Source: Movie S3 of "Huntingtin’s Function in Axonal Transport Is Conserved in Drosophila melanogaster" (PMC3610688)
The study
The authors ask what the Drosophila huntingtin protein does in the transport of vesicles along axons, using cell lines, rat cortical neurons and living fly larvae with or without the huntingtin gene.

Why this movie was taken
It is the control recording for the comparison with huntingtin knockout larvae. Intact third-instar (L3) larvae were gently compressed between two coverslips and filmed by fast confocal videomicroscopy. Synaptotagmin-GFP, a synaptic vesicle marker, is expressed in motoneurons (ok6-Gal4, UAS-Syt-GFP) and shown in white. Top: the recording of motoneuron axons. Bottom: the vesicles that were later tracked, as dots on black (green anterograde, red retrograde, blue stationary); this panel is empty in the first and last frames. Which end of the image faces the cell body is not stated. The printed clock runs from 0 to 89 s over 301 frames, about 0.3 s apart (the methods give 0.2 s). Scale bar 5 µm. The genotype is not printed in the frames; it comes from the caption and file number.

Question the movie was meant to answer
How do synaptotagmin-GFP vesicles behave over time in control motoneuron axons: do they move, in which direction, and how fast?

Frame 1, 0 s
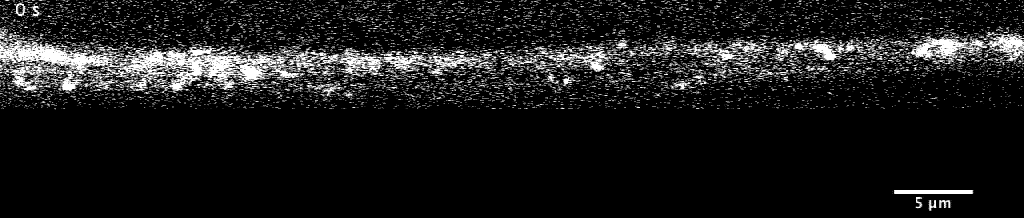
Motoneuron axons in a living L3 larva are carrying synaptic vesicle proteins between their cell bodies in the ventral nerve cord and their terminals on body-wall muscle. From other work, axonal microtubules point their plus ends toward the terminal. Kinesins, chiefly the kinesin-3 Unc-104 for synaptic vesicle precursors, pull cargo outward, while dynein with dynactin returns it to the soma. One carrier can bind both motor types, so it may run, pause or reverse. Huntingtin is thought to act as a scaffold linking motors to vesicles; this control, with the gene intact, sets the baseline for the knockout.

At 0 s, synaptotagmin-GFP fills a strip about 3 µm across, probably several axons side by side in a nerve. Discrete bright spots, likely single carriers or small clusters, sit against a diffuse signal that may come from dimmer, unresolved or out-of-focus vesicles and axonal membrane. The cargo is unevenly spread: dense toward one end, where spots merge in the close-up, and sparser with separate spots along the middle. Crowding could reflect paused vesicles or overlapping axons. One frame cannot separate moving from stalled cargo, and no tracks are drawn yet; nor is the direction of the soma known.

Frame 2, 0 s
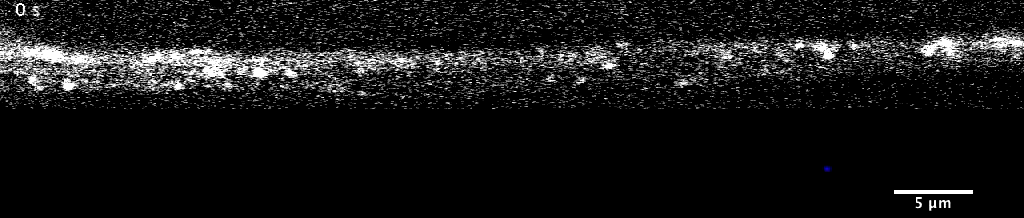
Two populations of cargo are already separating: some carriers seem to be moving along the axons while others stay put. With the clock still reading 0 s, a bright spot in the sparse middle stretch sits about 0.8 µm further along, and one at the edge of the crowded region about 0.5 µm further, both in the same direction. Neighbouring spots barely shift, so compression or drift of the whole nerve is a poor explanation. If these are the same vesicles, they covered that distance in under a second, far too directed for diffusion and compatible with motor-driven fast transport. One step cannot prove identity, and without the soma's position I cannot assign kinesin or dynein.

The first tracked vesicle is scored stationary, and it matches a bright cluster that holds its place. It may be tethered, or its motors may be detached or balanced; a pause this brief cannot tell.

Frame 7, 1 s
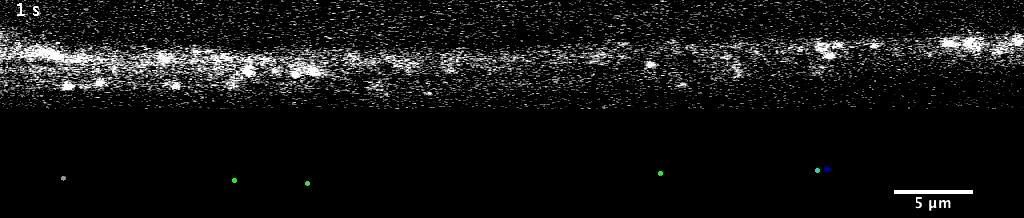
Carriers are running steadily toward the terminal, and several pass cargo that is standing still. The middle vesicle advances about 0.5 µm in every frame, 2.6 µm in all, without a visible pause. That is roughly 1.7 µm/s on the printed clock (2.6 µm/s at the stated 0.2 s interval), and it strengthens the case for processive motors over diffusion. Because the authors score it and at least three others as anterograde, I can now orient the axons: the crowded end faces the soma, and kinesin, probably Unc-104, is the likely engine.

Near the crowded region a bright carrier catches a slower one, merges with it for a frame or two, then two spots separate again. Closer to the soma another passes a spot that holds its place. Separate microtubules or neighbouring axons would allow this, although leader and follower could have swapped roles during overlap. The vesicle scored stationary has not moved, so arrest seems local to individual cargoes. No retrograde run is evident yet.

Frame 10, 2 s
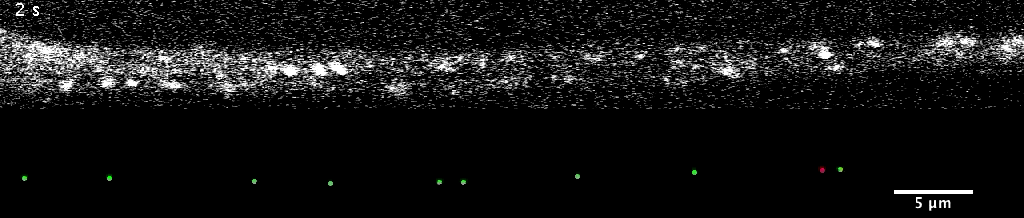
Anterograde cargo keeps streaming toward the terminal, but carriers differ in speed. Two bright carriers just beyond the crowded region advance about 0.5 µm per frame, as the middle vesicle did earlier. The one behind them covers about 0.9 µm per frame (near 3 µm/s on the printed clock) and closes the gap. It probably has more engaged kinesins or less drag. Spots along the axon edge nearer the soma hold still while another passes outward, so arrest remains local.

The arrested vesicle toward the terminal is now scored retrograde, after an anterograde one passes it. Its mark shifts only about 0.3 µm and the bright cluster there shows no clear backward run, so dynein taking over is plausible but unproven. A dim spot in the middle stretch also slips about 1 µm somaward, possibly the first true return run.

Nine vesicles are now scored anterograde against one retrograde, though the rise may reflect tracks being started rather than cargo being activated.

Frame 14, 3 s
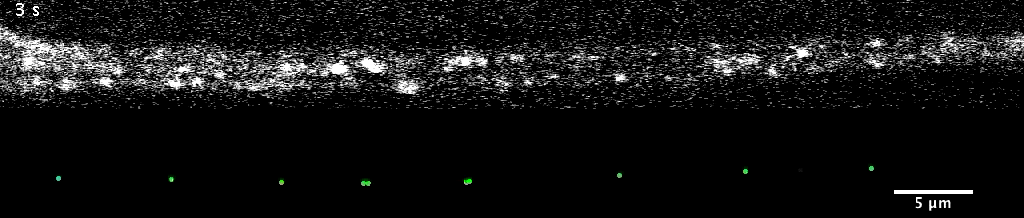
Dynein-type return transport is now visible: the bright cargo that had been parked toward the terminal runs about 1.4 µm somaward. This settles what I left unproven in the last note. It averages roughly 1.2 µm/s on the printed clock, slows at the end, and its track fades out. So this vesicle was arrested but not disabled; probably dynein engaged while kinesin was inactive or detached.

Release also works outward. A cargo at the nerve edge, just beyond the crowded region, holds for two or three frames, then advances about 0.6 µm toward the terminal. By contrast, one vesicle scored anterograde barely advances until its follower draws level.

Carriers still differ in speed. Near the soma, one runs about 1 µm per frame (around 3 µm/s) past three edge spots' neighbourhood where cargo stays put, while others make 0.4–0.7 µm. In the close-up, a bright follower catches its leader and they merge into one spot, perhaps only by overlap in neighbouring axons.

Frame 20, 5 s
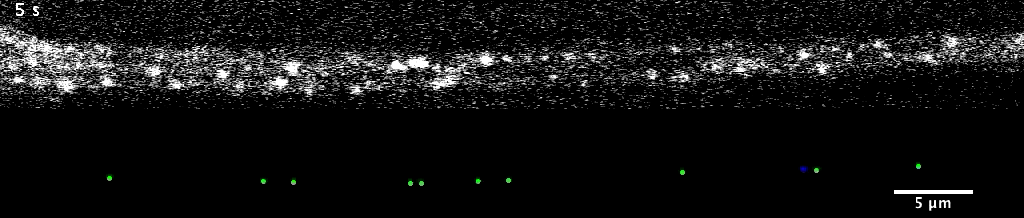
Outward flow continues, but its speed depends on the individual carrier. Near the crowded region one vesicle covers about 5.9 µm in 1.8 s, near 3.3 µm/s on the printed clock, and bears down on another scored anterograde that creeps only 0.8 µm. Two others, near the soma and near the terminal end, hold about 0.5 µm per frame. The overlapping pair in the middle separates: a dim carrier runs ahead at roughly 0.45 µm per frame while the bright one almost stalls, so they had not fused. The cargo released at the nerve edge picks up from about 0.3 to 0.5 µm per frame, perhaps as more kinesins engage.

The vesicle that returned somaward now rests, scored stationary, so its track had not ended as I suggested; dynein motion gave way to a pause. An anterograde carrier passes it without dislodging it, then takes one short step, too brief to call a slowdown.

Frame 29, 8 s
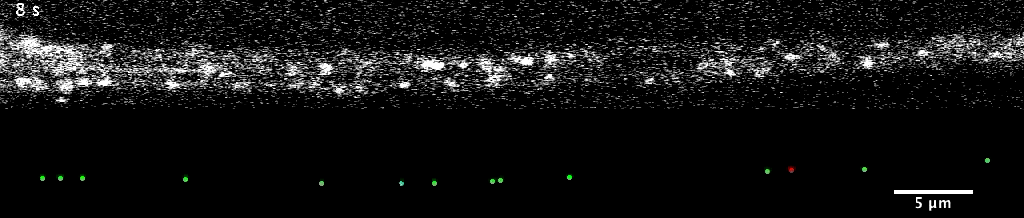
Dynein-type transport restarts: the vesicle that had paused after its somaward run moves somaward again, about 0.8 µm at roughly 0.7 µm/s, slower than its first run. Resuming in the same direction suggests that its motor bias persisted through the pause, perhaps because dynein stayed bound; a brief kinesin–dynein stalemate is an alternative. Its anterograde neighbour keeps advancing, at about 0.33 µm per frame.

Near the crowded region, the fast carrier catches the creeping one and passes it, covering about 8.7 µm at nearly constant speed (3.2 µm/s on the printed clock). So the slow cargo does not block the path; separate microtubules or axons would explain this. The slow one creeps at about 0.13 µm per frame, then reaches 0.4 µm per frame only after being passed, probably by its own motor switching. Farther along, another carrier appears to overtake a near-stalled one.

Three newly tracked anterograde vesicles enter from the soma side, so outward supply continues.

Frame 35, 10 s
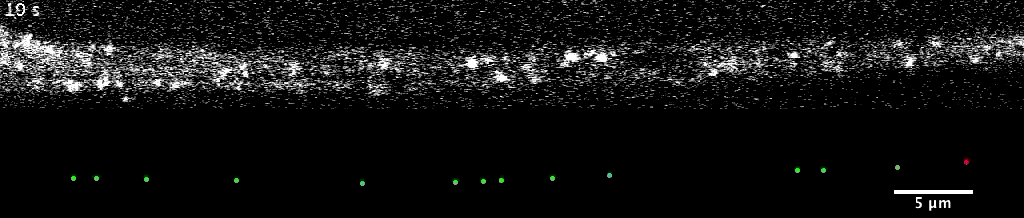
Two-way traffic becomes clearer as a second dynein-type carrier comes in from the terminal side. It runs about 2.7 µm somaward at roughly 1.8 µm/s on the printed clock, crossing an outbound vesicle without either being visibly held up.

The earlier returning vesicle changes direction: its somaward run ends and it is rescored anterograde, but the bright spot then creeps outward only about 0.7 µm. Its motor bias therefore lasted only seconds, probably because kinesin engaged or dynein let go. An anterograde neighbour draws level and goes ahead at about 2 µm/s; a swap of identities while they overlap remains possible.

In the middle stretch, one bright carrier catches another and they become one spot, still unresolved at the end. Another carrier overtakes both, covering about 4.4 µm at roughly 3.6 µm/s, on a path about 1 µm to the side. That separation favours parallel axons over two tracks within one thin axon.

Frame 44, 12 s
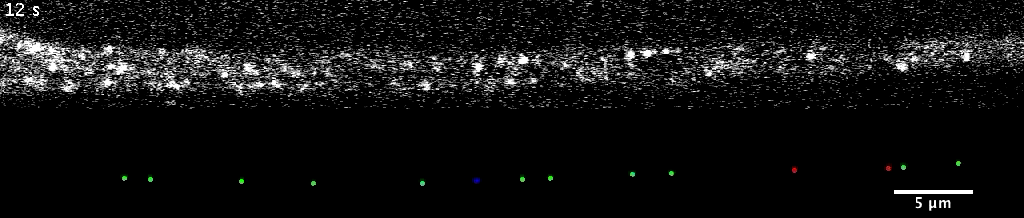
Dynein-type transport proves highly processive. The returning carrier near the terminal end runs another 5 µm somaward at about 1.9 µm/s on the printed clock, crossing two outbound vesicles in turn without slowing. Opposing cargo therefore does not obstruct it, as expected if they use separate microtubules or axons.

Outward carriers still travel at individual speeds, about 1.2–2.3 µm/s for most. In the middle stretch, the merged bright spot resolves into two: one holds its place and is now scored stationary, while the other runs about 2 µm ahead. So they had overlapped, not fused, and arrest again affects one cargo beside moving ones, probably through tethering or loss of motor engagement. Just ahead, one tracked vesicle passes another creeping at about 0.5 µm/s.

The vesicle that had turned outward is rescored retrograde after creeping another 0.7 µm, suggesting a second reversal. However, the bright spot there does not follow the track back, so a tracking switch to a dimmer carrier is also possible.

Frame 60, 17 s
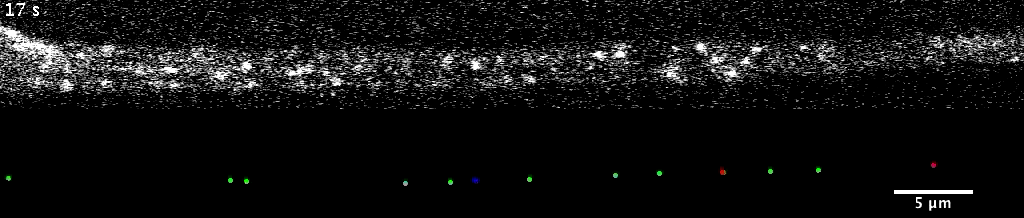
Carriers in these axons keep passing one another freely, and now dynein-type and kinesin-type traffic cross repeatedly. The vesicle whose second reversal I doubted is tracked about 4.6 µm somaward at a steady 0.9–1.0 µm/s on the printed clock. The bright spot that had crept outward now moves somaward close to that mark, so a genuine reversal looks more likely than a tracking switch. Two outbound carriers cross it at about 1.8–2 µm/s, with neither direction visibly slowed. The faster returning vesicle covers another 5.5 µm at about 1.9 µm/s before its track ends, perhaps lost from focus; another retrograde carrier is scored near the terminal end by 17 s.

The stationary vesicle holds its place throughout, nearly 5 s, while an outbound one passes at an unchanged 1.4 µm/s, consistent with tethering or motor disengagement of that cargo alone. Just ahead, the creeping vesicle accelerates from about 0.5 to nearly 2 µm/s, then appears to slow again, probably as its number of engaged motors changes.

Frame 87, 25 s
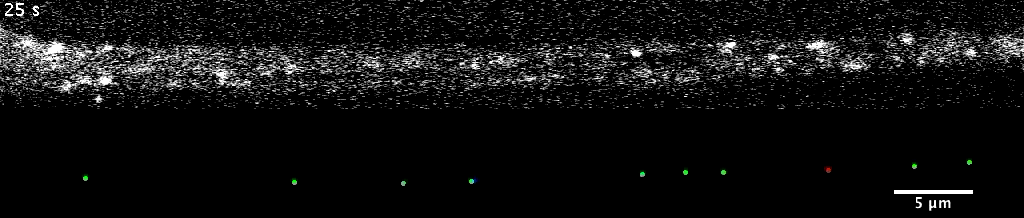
Pausing now proves reversible in both directions, and each carrier resumes the way it was going. The returning vesicle near the terminal end stops for over a second, then runs about 3.5 µm further somaward at roughly 0.9 µm/s on the printed clock, as a bright spot there does too. An outbound carrier beyond the middle is scored stationary for about 3 s, then edges outward by at most 0.5 µm. Direction memory across pauses suggests that one motor type stays dominant or bound.

Speed also switches without arrest: of two outbound carriers travelling as a pair, the follower drops to about 0.6 µm/s, then recovers to the leader's 2.2 µm/s, probably by regaining engaged kinesins. The vesicle that reversed earlier is tracked another 4.4 µm at 0.9–1.0 µm/s before its track ends, though its spot no longer stands out from its surroundings. The long-arrested vesicle has now held for about 14 s while outbound carriers passed at 2.1–2.4 µm/s, which favours tethering over a brief motor stalemate.

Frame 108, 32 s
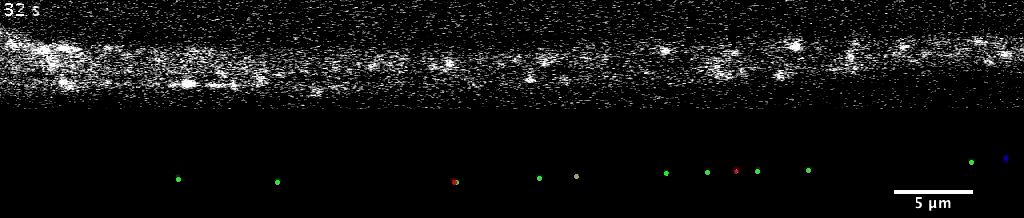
Release from long arrest is now visible, and it runs in reverse: the vesicle held for about 17 s moves somaward, covering roughly 1.2 µm at 0.35 µm/s on the printed clock while its bright spot shifts too. Since it arrived outbound, my claim that paused carriers always resume in their original direction was too general. Any tether was reversible, and dynein probably gained the upper hand slowly, perhaps against still-engaged kinesin.

Farther along, another paused carrier moves outward about 1.3 µm, then stops again. The returning vesicle covers 5.7 µm, slowing to about 0.4 µm/s. One outbound carrier drops from about 1.7 to 0.4 µm/s as it crosses this vesicle; interference on a shared track is possible, but its bright spot was already decelerating, and another crosses with little slowing, so motor loss fits equally well.

Outward supply continues: a bright carrier leaving the soma side runs nearly 11 µm at about 3 µm/s.

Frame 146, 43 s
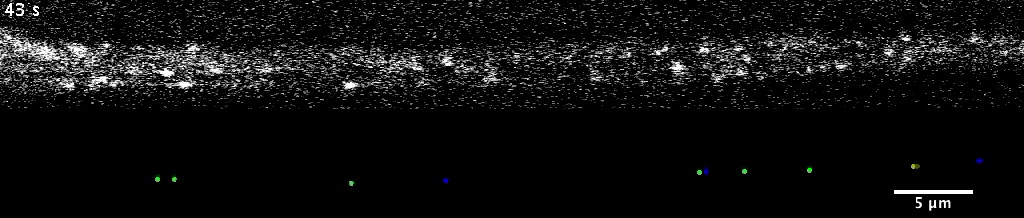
Long arrests and fast runs now coexist along the same stretch, so transport is being stopped and restarted cargo by cargo. The vesicle that had turned somaward gains only another 0.6 µm, then rests for about 10 s with its bright spot in place, so the dynein-type advantage I inferred was short-lived. A bright outbound carrier passes it at 3.2 µm/s without slowing, then decelerates to about 1.9 µm/s, probably by losing engaged kinesins. The next runs nearly 20 µm at a steady 2.7 µm/s, showing how processive these carriers can be.

Near the terminal end, two outbound carriers are arrested. One holds for about 10 s; the other rests at least 5 s, then is tracked somaward at 1.3 µm/s past its still-resting neighbour. Its raw signal is dim, but a second reversal after arrest suggests that pauses can let motor dominance switch. The slower returning vesicle picks up from 0.6 to 0.8 µm/s before its track ends.

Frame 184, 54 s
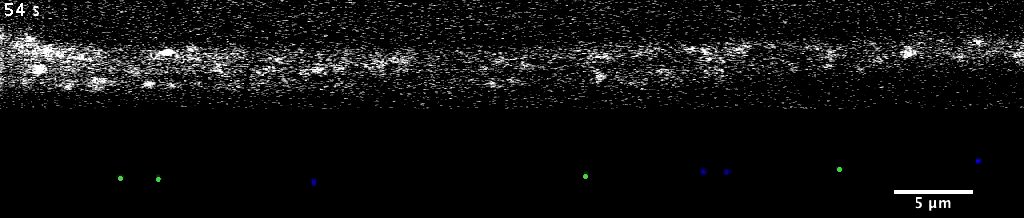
Dynein-type transport restarts after a long rest: the vesicle that had turned somaward and parked for about 10 s runs some 8 µm further somaward, mostly at 0.8–0.9 µm/s on the printed clock, then stops again. I had called its somaward bias short-lived, but it outlasted the pause, so dynein probably stayed bound or regained dominance.

The other reversed vesicle, from the terminal end, covers about 11 µm, first near 1.5 and then 0.9 µm/s, and parks within 1.5 µm of a cargo arrested throughout.

The bright outbound carrier that had been slowing arrests fully at about 46 s, after its track ends, and holds for nearly 6 s. The next one, still near 3 µm/s, then passes it; the parked spot disappears and a double spot travels on, so it probably restarted. The mark falls behind this pair and may follow a dimmer carrier. Passing cargo can also be mis-scored: near the terminal end the resting vesicle is marked as leaving at about 50 s, but its spot stays at the nerve edge while a newcomer goes by.

Two others hold 1.3 and 1.5 µm/s for several seconds, so each carrier keeps its own speed.

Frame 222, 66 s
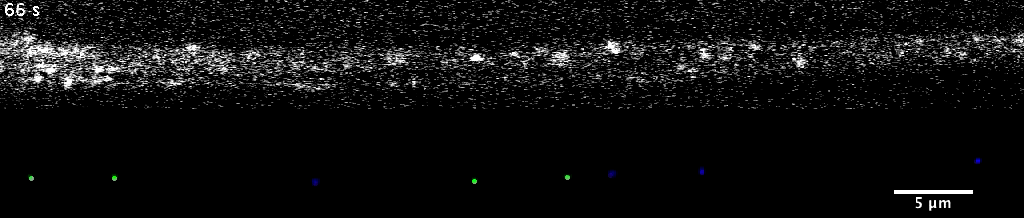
Dynein-type transport frees another parked cargo: the reversed vesicle that had stopped 1.5 µm from a resting one starts again, crosses it, and runs about 7 µm somaward at roughly 0.9–1.1 µm/s on the printed clock. It then rests for nearly 3 s at a place where another bright spot, which had just slipped about 1.4 µm somaward, was already parked. Two cargoes stopping together suggests a local anchoring site, or overlap of neighbouring axons. The resting cargo it crossed has not moved for about 30 s, so that one is not an obstacle.

Two outbound carriers leave the soma side at different speeds. They overlap at about 58–60 s, near a stationary vesicle, then separate, the simplest reading being that the faster (about 2.5 µm/s) overtakes the slower (1.8 µm/s). Neither slows there.

Farther out, a carrier at about 3.1 µm/s catches one moving at 1.5 µm/s at about 57 s. They become a single bright spot that advances at about 1.4 µm/s, then barely moves for nearly 6 s after tracking ends. The two may share a microtubule or simply overlap. Kinesin-type runs therefore also end in arrest, and the tracks undercount such pauses.

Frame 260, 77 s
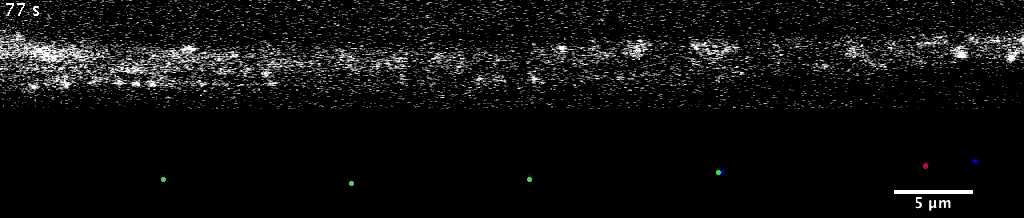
Parked cargo now restarts in both directions. At the site where two vesicles rested together, one is rescored anterograde at about 68 s, around when a faster carrier passes. It creeps some 7 µm outward at 0.6–0.8 µm/s on the printed clock, its spot moving with it, probably with few engaged motors or against residual dynein. The other stays until about 74 s, then moves some 3 µm somaward at about 1.2 µm/s, untracked, and rests again, so neighbours at one site can be released by opposite motors. Which of them had arrived somaward cannot be told. Farther out, the bright arrested spot leaves after about 13 s and runs outward at about 1.1 µm/s, so its arrest was reversible.

The next parked vesicle edges out only about 1 µm and rests again as the creeper draws level; a shared obstacle or mere overlap could explain this.

The fast passing carrier covers over 25 µm at a steady 2.7 µm/s and crosses a somaward vesicle moving at about 1 µm/s. Both go past the cargo near the terminal end, which has now rested for about 45 s, so tethering remains likelier than a blocked path.

From the soma side, one carrier holds 2.3 µm/s for 26 µm, while its follower drops from about 2.2 to 1.5 µm/s, then partly recovers.

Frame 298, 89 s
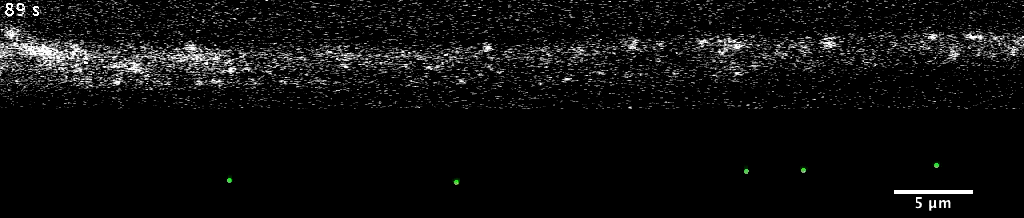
Dynein-type and kinesin-type transport both continue to the end of the recording. In the middle stretch the spot that had slipped somaward and parked leaves again at about 82 s, runs some 5 µm further somaward at roughly 1.5 µm/s on the printed clock, then holds for about 4 s. No track marks it, so the scoring undercounts returns, and its direction has again survived a pause.

Outward, one bright vesicle enters from the soma side and keeps about 1.6–1.7 µm/s. Another is marked at about 3.4 µm/s for 24 µm, but no clear spot follows its mark in this crowded stretch. A carrier running at about 2.6 µm/s overtakes the creeping vesicle, which keeps to about 0.45 µm/s, then slows to about 1.9 µm/s, probably by losing engaged motors. The tracked somaward vesicle slows from about 0.7 to 0.4 µm/s before its track ends, so its fate is unknown.

Arrest persists too. The cargo near the terminal end has now rested for about 57 s. The other parked vesicle loses its track after 86 s, but signal remains there, so release is unproven.

Over 89 s, these control axons sustain mainly outward fast transport, with slower returns, pauses and reversals set vesicle by vesicle. Huntingtin's contribution can only be judged against the knockout.

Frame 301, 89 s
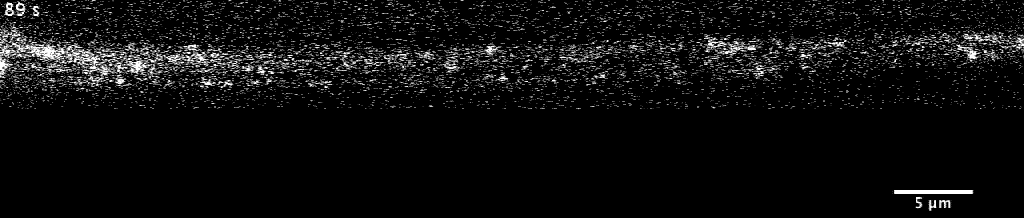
Kinesin-type transport is still running when the recording stops. The last tracks end over these three frames, but the vesicles have not arrested. The carrier near the soma side still advances about 0.5–0.7 µm per frame, roughly 2 µm/s on the printed clock, and its spot remains faintly traceable after its mark disappears. The fast mid-stretch mark still steps about 1 µm per frame, although its vesicle is too dim to follow independently. The last tracked vesicle creeps about 0.3 µm per frame. Near the terminal end, an untracked spot moves outward about 1.2 µm.

Bright spots beside these runners hold their positions, including the one that had just returned somaward, so moving and parked cargo still coexist. A bright signal also appears at the soma-side edge, probably another carrier arriving, which fits continuing supply, although its motion cannot be followed. No clear new somaward run is visible, but about a second is too short to conclude that dynein-type transport has ceased.

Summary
Motoneuron axons move synaptic vesicle proteins between soma and terminal. From other work, kinesins (chiefly Unc-104, needed for synaptotagmin to reach the terminal, PMC5605197) pull cargo along microtubules toward the terminal, and dynein returns it. Throughout these 89 s, mainly outward traffic runs alongside fewer somaward carriers and parked ones. From 1 s, carriers stream outward, each at its own speed. By 3 s a parked vesicle runs somaward, and at 10–17 s returning vesicles cross outbound ones without visible hindrance. A cargo scored stationary from about 12 s holds for about 17 s, turns somaward by 32 s, rests again, then covers about 8 µm by 54 s. At about 64 s a returning vesicle stops where another cargo is already parked; from there one leaves outward at about 68 s and one somaward at about 74 s, which runs a further 5 µm somaward at 82–85 s. One cargo near the terminal end rests from about 32 s to the end while others pass. Motion continues into the last frames; tracking, not transport, ends there. Pauses and reversals occur vesicle by vesicle, probably through changes in motor engagement or tethering, although no motor is seen directly. Signal in the nerve falls to roughly half, fastest in the first seconds, which fits bleaching better than loss of carriers.

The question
The movie answers it partly: behaviour clearly, exact speeds and direction less so. Synaptotagmin-GFP vesicles move, mostly outward as the authors scored them: about 72% of all marked positions are anterograde, 18% stationary and 9% retrograde. The frames at 3, 17 and 54 s show the mix: only anterograde marks apart from one fading track at 3 s, two retrograde and one stationary at 17 s, four stationary beside four anterograde at 54 s. The 0 and 89 s frames carry no tracks. On the printed clock, the outward marks move at a median of about 1.8 µm/s (middle half 1.3–2.3, fastest above 3) and the somaward marks at about 0.9 µm/s (mostly 0.4–1.8); a true 0.2 s interval would raise both about 1.5-fold. Soma position is inferred from the scoring. Several bright carriers pause, restart or return without being tracked, some marks follow no distinct spot, and identities can swap when vesicles overlap, so pauses and returns are undercounted. Huntingtin's role needs the knockout.

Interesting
1. Direction often survives pauses but can switch. A vesicle that had arrived outbound parked, turned somaward by 32 s, rested about 10 s, then continued somaward. Opposing motors may stay bound while adaptors or huntingtin set the bias, but purified dynein and kinesin-3 on artificial vesicles pause and reverse without any regulator (PMC10662051), so chance changes in engaged motors could suffice. Moderately sure of the reversal, since tracks can swap. Test: two-colour imaging of vesicles with tagged dynein or Unc-104, in single labelled axons.

2. Carriers hold different speeds for many seconds, then some shift without stopping: one follower fell to 0.6 and recovered to 2.2 µm/s by 25 s. Engaged motor number or drag could change. The differences are clear, the cause is a guess. Test: lower Unc-104 dosage and measure speed switching in sparsely labelled axons.

3. One cargo stays arrested for about 57 s while others pass, and elsewhere two cargoes stopped at the same spot and later left in opposite directions. This suggests tethering or local anchoring sites rather than a blocked nerve. Sure of the long arrest, unsure of the cause, and overlap of neighbouring axons could mimic a shared site. Test: co-image microtubule ends, actin and mitochondria, and ask whether later vesicles stop at the same sites.

